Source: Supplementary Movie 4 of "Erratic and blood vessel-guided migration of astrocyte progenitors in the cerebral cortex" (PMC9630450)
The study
The authors label cells born in the ventricular zone of the embryonic mouse cortex by in utero electroporation, film them in brain slices and in living embryos, and ask how astrocyte progenitors move and where they settle.

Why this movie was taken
It examines astrocyte progenitors and blood vessels together. Flt1-DsRed embryos, whose vascular endothelial cells express DsRed (shown magenta), were electroporated at E15 with the rDIO plasmids, which give GFP (green) in the astrocyte lineage and remove it from neurons. No gene was disrupted. Coronal slices, 250 µm thick, were cultured and filmed by confocal microscopy (at E17 in the text; the legend says the next day). Typically about 10 focal planes (about 50 µm) were merged per frame. Single panel; white arrows were added by the authors. The printed clock runs from 00:00 to 09:00, read as hours:minutes, about 30 min per frame. No scale bar is visible, and the direction of the brain surface is not labelled.

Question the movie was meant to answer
What do the GFP-labelled cells do over several hours, and how do their positions relate to the blood vessels?

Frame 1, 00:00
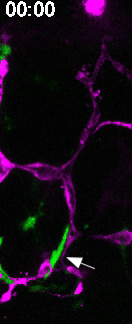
Two lineages share this piece of embryonic cortex. Endothelial cells, reported by Flt1-DsRed, form a branching capillary mesh around avascular tissue. Among them are GFP-labelled cells of the astrocyte lineage, descended from ventricular-zone progenitors that are turning from making neurons to making glia. These cells must leave the germinal zone and spread through the cortical wall. Vessels could help by offering a basement membrane to grip and endothelial signals to follow; oligodendrocyte precursors are known from other work to crawl along vessels in this way. The movie tests whether astrocyte progenitors do the same or move independently of the mesh. In a cultured slice there is no normal blood flow, so any guidance would have to come from the vessel wall or surrounding tissue.

At the start, the arrowed progenitor is strongly polarised: its slender soma extends a long, straight process beside a capillary, tapering toward a vessel branch point. That shape suits a migrating cell, probably with the process leading, but one frame cannot show movement. Another labelled cell also lies against a vessel, while a shorter one sits within the avascular space, so vessel association is not universal. Because about 50 µm of depth is merged, apparent contact could be overlap; staying aligned while moving would be stronger evidence.

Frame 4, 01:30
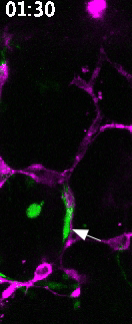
The arrowed progenitor is migrating, and it follows the capillary around a bend, which supports the earlier guess that its tapered process was leading. For the first hour its front stays near the vessel junction while its rear draws in, leaving the cell shorter and thicker. In the next half hour it advances past the junction, turns to align with the next vessel segment and sends a process along it toward the upper branch point, leaving a fine trailing tip. Rear contraction by actomyosin followed by new adhesion at the front would explain this stop-and-go advance. Because the cell changes direction with the vessel, chance overlap in the merged depth is less likely, though a parallel fibre could also guide it.

The progenitor in the avascular space extends a process toward the vessels, shifts slightly the same way, then retracts most of the process and rounds up. It may be pausing or preparing to divide; rounding alone cannot tell us. The capillary mesh itself barely changes.

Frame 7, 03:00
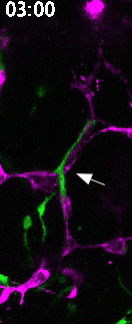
The arrowed progenitor continues along the capillaries, leading process first. Its tip crosses the next junction by 02:00 and extends along the oblique vessel, reaching the following branch point by 03:00. The soma follows more slowly, thinning and entering the junction as its rear draws up. Such lag suggests that the process anchors ahead before actomyosin and microtubule motors bring the nucleus forward, though neither is labelled. Following a second bend strengthens the case for vessel guidance. The small wedge of cell at the junction may be a brief probe of the side branch or simply the cell bending.

The rounded progenitor was almost certainly in mitosis: by 02:00 two touching cells replace it, and they have separated by 03:00. Both daughters regrow processes quickly, and one becomes bipolar, with one process reaching toward the vessels. So a progenitor can divide away from capillaries while still in transit, adding cells to the lineage. Whether this daughter will attach to a vessel is not yet clear.

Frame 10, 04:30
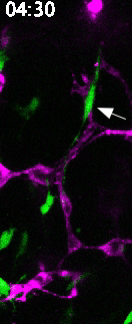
The arrowed progenitor's soma now catches up with its leading process, in the fastest stretch so far: between 03:00 and 04:00 the cell's centre covers roughly twice the distance per half hour that it did before. By 03:30 the bulk of the cell has moved past the lower junction while the process already reaches beyond the next one. By 04:00 the soma is at that branch point, and by 04:30 it lies along the following vessel segment, moving more slowly. It bypasses the side vessel, following the branch its process had already entered, so the process probably selects the route before the nucleus commits. A fine, beaded thread behind the soma follows the bent vessel back past the lower junction; probably a stretched trailing process still attached there.

The daughter nearer the vessel loses its rear process and becomes compact, keeping a thin process toward the vessel but advancing little. Its sister lengthens, shifts the other way and dims, perhaps leaving the imaged depth. A faint cell in the upper avascular space also moves opposite to the arrowed cell, so progenitors here share neither one direction nor an obligatory vascular track.

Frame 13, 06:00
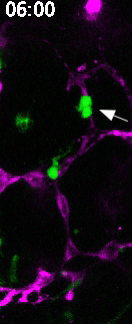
The arrowed progenitor stops migrating and divides while still on the capillary. Its soma advances slightly and swells by 05:00, as the beaded thread draws up from below the lower junction, confirming that it was this cell's trailing process. By 05:30 both processes have shortened and the thicker soma has slipped back to about where it lay at 04:30; by 06:00 two rounded, touching lobes lie end to end along the vessel, most likely daughters in or just after cytokinesis. Mitotic rounding probably loosens its matrix adhesions, as in other cultured cells (PMC10104879), yet the cell keeps its place on the vessel. So division occurs both on and off capillaries.

The earlier-born daughter reaches the vessel: its process touches by 05:00, the soma follows to the junction by 06:00, and a branched process extends beside the oblique vessel the arrowed cell used. Four hours after its birth, its rounded soma more likely reflects migration than another mitosis. Its presumed sister keeps moving the opposite way. The faint progenitor in the upper avascular space stalls and rounds, so stopping is not tied to vessels.

The mesh is also remodelling. From the blunt endothelial stub above the dividing cell, a short spike lengthens into a long, thin strand by 06:00, probably a filopodium or new sprout.

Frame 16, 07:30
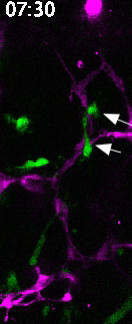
The division is now complete, and the two daughters behave differently. By 06:30 their somas have separated, linked at most by a fine neck; the upper one stays compact beside its birth vessel, with short protrusions by 07:30. The lower one moves back along its mother's route, bulging away from the capillary before reaching the junction at 07:00. There it spreads a fan of fine processes past the vessels, while the link to its sister has thinned almost to nothing. By 07:30 it has withdrawn most of the fan, and a much longer, thicker process spans most of the gap toward its sister. It is probably sampling possible routes, with protrusions that fail to adhere collapsing. Polarity thus seems to be rebuilt after mitosis, and the mother's direction is not simply inherited.

The earlier-born daughter leaves the vessel, so its contact was transient. By 06:30 its soma has left the junction for avascular tissue, still tethered by a process; its other branch then breaks up or retracts. Vessel attachment therefore looks reversible.

Lower down, a dim bipolar cell appears by 07:00 and extends a process toward a capillary, perhaps entering from another depth. The new endothelial strand persists.

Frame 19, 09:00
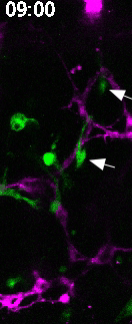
The two daughters now separate fully and use the vessels differently. The upper one leaves its birth capillary by 08:00, extends a process across the avascular loop by 08:30, and nears the loop's far corner by 09:00, dimming as if changing depth. It thus crosses open tissue toward the branch point its mother's leading process had reached before dividing. The lower one loses the process toward its sister by 08:00 and points fine protrusions the opposite way, then withdraws these; by 09:00 it has regrown a long process along the capillary in its mother's direction. Its soma barely advances, so polarity is still being tested, perhaps through competition between processes for adhesion.

The dim bipolar cell climbs to the vessel, process first. At 08:00 its long process crosses that vessel and runs through open tissue to meet the lower daughter in the merged depth; by 09:00 the soma sits on the vessel with a shorter process along the segment the mother used. Another bright progenitor enters along the transverse vessel, then pushes a fan-tipped process obliquely off it. Shared tracks are therefore plausible, though not obligatory.

The earlier-born daughter becomes three-pronged, then by 09:00 has shifted back toward the junction and rounded up just short of the vessels; pausing, stress or a second mitosis are all possible. The upper progenitor that had stalled stays put and looks vacuolated, perhaps unhealthy or phagocytic.

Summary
Endothelial cells form a capillary mesh that GFP-labelled astrocyte-lineage progenitors can use as a track, without being bound to it. From 00:00 to 04:30, the arrowed progenitor follows successive vessel segments around bends. Its leading process extends first, its soma catches up in bursts, and a thin trailing process is drawn in later. This fits cycles of adhesion and actomyosin contraction, neither of which is labelled. It shortens and slips back by 05:30 and divides on the vessel by about 06:00. The daughters' somas separate by 06:30; by 09:00 one has crossed the avascular loop toward its far corner, while the other lingers by the original capillary, repeatedly rebuilding its protrusions.

A second progenitor rounds up in avascular tissue at 01:30 and yields two cells by 02:00. One daughter touches a vessel between 05:00 and 06:00, leaves by 06:30, and is round in avascular tissue near the junction at 09:00. A third cell reaches the mesh by 09:00, and a fourth enters along a transverse vessel. Migration, division and renewed polarisation thus alternate, and vessel contact is gained and lost.

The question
Over nine hours, the labelled cells migrate, change direction, pause and divide. Some follow vessels closely: the arrowed cell stays aligned through several bends (00:00–04:30), which chance overlap explains poorly. Others move or divide away from vessels (01:30–03:00, 06:30–09:00), so contact is frequent but neither permanent nor required.

The movie answers clearly what these cells do, but only partly how they relate to vessels. It shows association without testing guidance: no vessel or adhesion molecule was disturbed, depth is merged, few cells are followed, and blood flow is absent. The unlabelled brain surface prevents judging radial direction, and nine hours cannot show final settlement or mature astrocyte identity.

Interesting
First, the leading process enters one vessel branch before the soma follows and bypasses the alternative (03:00–04:30). It may select the route by local adhesion. I am fairly confident of the sequence, but not the mechanism. Labelling the centrosome and actin, ablating the process at a junction, or blocking integrins would test this.

Second, sisters diverge after both divisions, and one arrowed daughter first moves back along its mother's route (06:30–07:30), though by 09:00 its new process points in the mother's direction again. Mitosis may reset polarity and help disperse clones. The divergence is clear, but two divisions cannot establish a rule. Tracking many sister pairs in three dimensions, with a fate marker, would show whether it is consistent.

Third, a thin endothelial strand grows from the blunt stub of the upper mesh. It is a short spike by 02:30, before the arrowed cell's process arrives there, lengthens sharply between 05:00 and 06:00, and persists to 09:00. It is probably a filopodium or new sprout; the early spike means that arrival did not start it, though nearby progenitors could still influence its growth. My confidence is moderate for growth, since the lengthening is progressive, and low for any influence, because the depth is merged. Full z-stacks with a tip-cell marker, with and without progenitor ablation, would test this.

